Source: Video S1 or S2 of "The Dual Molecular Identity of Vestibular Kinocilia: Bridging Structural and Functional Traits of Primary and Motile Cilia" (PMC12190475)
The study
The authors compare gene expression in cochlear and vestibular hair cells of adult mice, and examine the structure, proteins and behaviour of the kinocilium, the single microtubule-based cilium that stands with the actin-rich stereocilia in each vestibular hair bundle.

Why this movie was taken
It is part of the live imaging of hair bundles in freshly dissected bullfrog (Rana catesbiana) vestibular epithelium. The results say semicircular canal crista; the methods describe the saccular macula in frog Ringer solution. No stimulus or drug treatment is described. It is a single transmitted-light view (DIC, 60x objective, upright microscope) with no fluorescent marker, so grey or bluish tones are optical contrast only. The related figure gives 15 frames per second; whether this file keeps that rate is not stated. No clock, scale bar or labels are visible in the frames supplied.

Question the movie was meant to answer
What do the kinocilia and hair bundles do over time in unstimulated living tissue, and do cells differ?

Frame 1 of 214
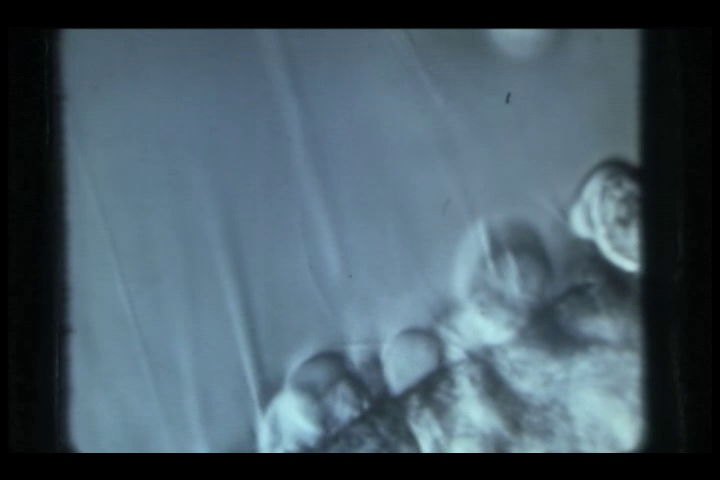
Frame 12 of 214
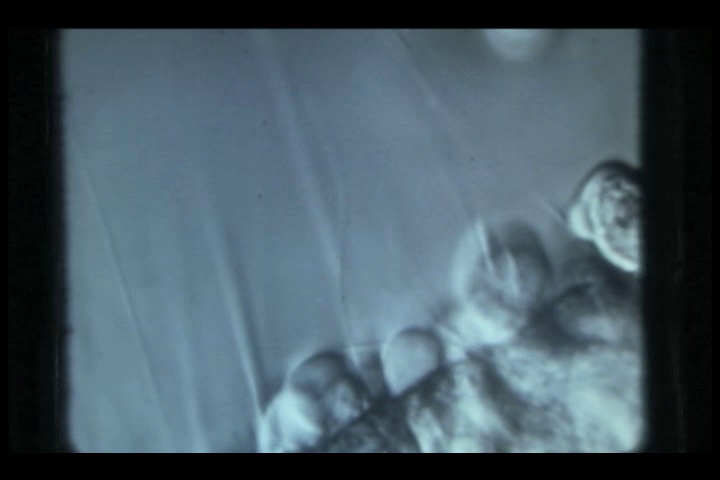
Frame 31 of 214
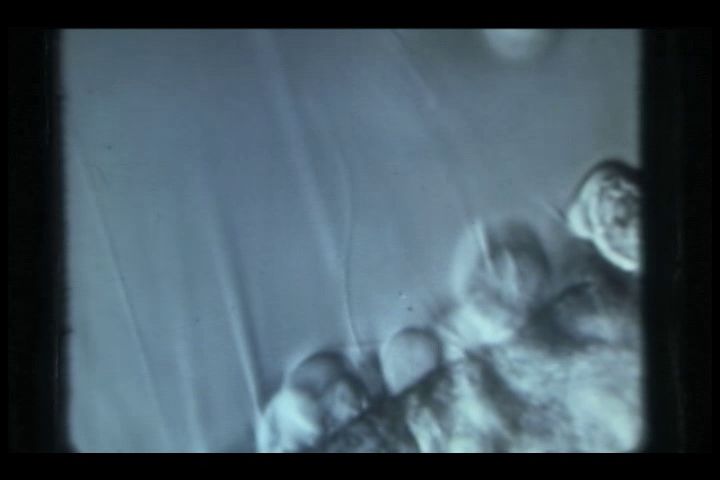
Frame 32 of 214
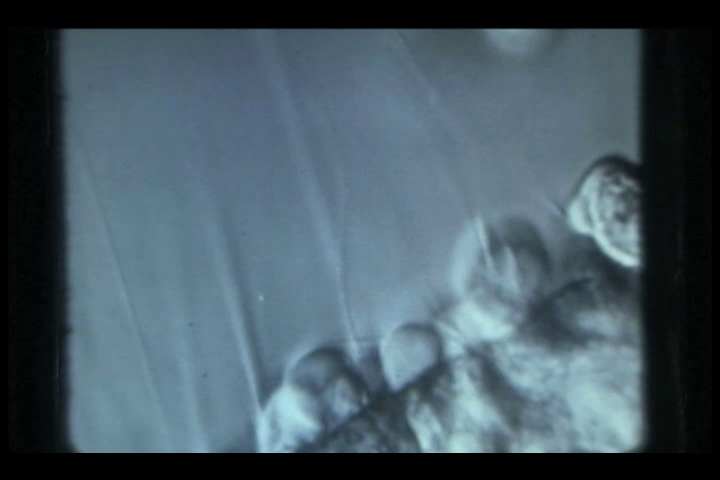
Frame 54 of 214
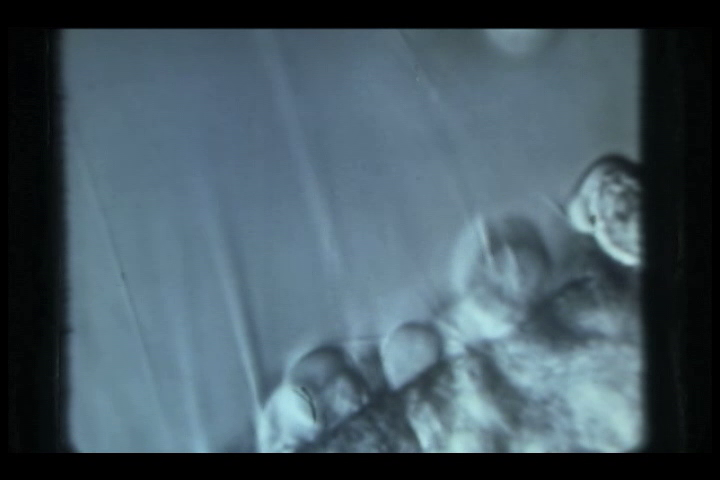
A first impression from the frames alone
One kinocilium beats rhythmically at large amplitude while its neighbours do not. Seen: the shaft repeats the same sequence about ten times (S-curve at 31, 89, 134, 172, 214; strong bow at 43, 80, 122, 144, 183; faint line past upright at 128, 147, 190), with no stimulus described. No other process swings comparably. Known: vestibular kinocilia are usually treated as passive links to the cupula or otolithic membrane, and spontaneous stereocilia bundle oscillations in bullfrog saccule are far smaller. Inference: the axoneme of this kinocilium probably retains dynein-driven motility, and cells differ in motor activity, load, stiffness or health.

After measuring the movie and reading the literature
One hair-cell cilium beats; two neighbours sway along
In frog balance-organ tissue one thin cilium lashes regularly like a sperm tail, as the authors themselves report, while most of the neighbouring structures measured stay almost still and two sway gently in time with it.

No test of motor, identity or flow can be made from these files, and only one beating cilium is available. With that limit, the beat is real. After the jitter of the film gate is removed, the thin shaft repeats one stroke about ten times: a slow leftward sweep in focus, then a quick faint return. The period is about 20.5 file frames. The leftmost point arrives about five frames later higher up the shaft than near the root in 10 of 10 beats, and in order through a third height in 9 of 10; one comparison between other heights held in only 8 of 10. The sweep also widens upwards. A bend that starts low and runs outwards fits an active axoneme better than a passive rod in a current.

The second movie is the same field shifted, so it shows the same cilium again, not a second cell. Its beat takes 13.3 frames early and 10.7 later. Near-duplicate frames and dirt suggest transferred cine film, so real frequency is unknown.

The claim about neighbours needs narrowing. None swings as far, but of five processes measured in the main movie, two keep step in 10 of 10 beats by 1.4-2.1 pixels, and three do not. The upper-right shaft also keeps step in 14 of 15 and 11 of 12 beats in the second movie, at different beat rates. Against a clean division, the left shaft is weakly in step there (9 of 15, 6 of 12), and the lower band is not reliably so. My first alignment of that movie was faulty; these numbers come from unaligned frames. Passive drag or contact is the simplest cause, but active synchrony is possible, and the thick band may be the cell's own bundle.

Dynein is a fair inference and untested in frog. Protein staining and gene expression in mouse and the central pair in bullfrog kinocilia support it indirectly. Identity as a kinocilium rests on the authors: the root lies between rounded domes that could belong to damaged cells. Why this cilium alone beats cannot be told.

The finding belongs to the authors. They describe flagella-like beating in about 1-5% of bullfrog crista cells, show it in Fig. 7B and cite older frog and eel work; the supplement adds nothing on it. Their 10 Hz does not fit 15 frames per second, and eLife says 5-10 Hz. Only the neighbour sway is unreported, and it comes from one field.

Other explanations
1) External flow, vibration or stage motion, 3%: 3 of 5 neighbours in main do not follow and the bend starts near the root. For it: the left shaft is weakly locked in media-4.
2) Transduction- or myosin-driven bundle oscillation rocking a passive kinocilium, 5%: amplitude grows upwards with a travelling lag and adjacent domes do not swing. Untested by drug in frog; the EGTA test is in mouse. The tiny 0.05 px root motion does not decide it.
3) Motile cilium of a non-hair cell or a loosened cilium of a damaged cell, 20-25%: not excluded. This changes identity, not the beat.
4) Film or sampling artefact, 1%: cannot make a local travelling bend; about 16 unique frames per beat and a sharp slow sweep argue against aliasing.
5) The two swaying neighbours beat actively in synchrony, 20%: no travelling bend was looked for successfully. The near-still lower part of the upper-right shaft (0.06 px) is out of focus and so weak evidence.

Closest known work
Nearest: PMC12190475 (opened), the same finding and film. What is left as new is only that 2 of 5 neighbouring processes sway in step with the beat, and even that is partly covered if the thick band is the cell's own bundle.
PMC13108966 (eLife version, passages opened): same claim, 5-10 Hz.
PMC13143272 (eLife Insight, opened): restates whip-like motion of single bullfrog kinocilia; rarity unexplained.
PMC3555896 (opened): zebrafish otic vesicle; kinocilia immotile, some other cilia motile.
PMC4634766, PMC3313926 (search openings only): synchronised or coupled bullfrog bundle oscillations, not kinociliary beating.
Flock 1977 and Ruesch and Thurm 1990: not opened; known only through the source's citation.

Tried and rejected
Gate weave as the cause: registered away in main. Registration of media-4 in a check was faulty (x shifts up to 7 px, y always 0, locked on the frame edge), so checks for media-4 neighbours were repeated on unregistered frames; the result held. Two-dimensional registration understated line-like shafts. The permutation null of a check is conservative because shifted rhythms stay partly locked. The band measurement may include the cilium crossing it, and its lower part was in step in only 11/15 and 5/12 cycles. Onset 179 rejected. A check gave no output; field match redone in a check.

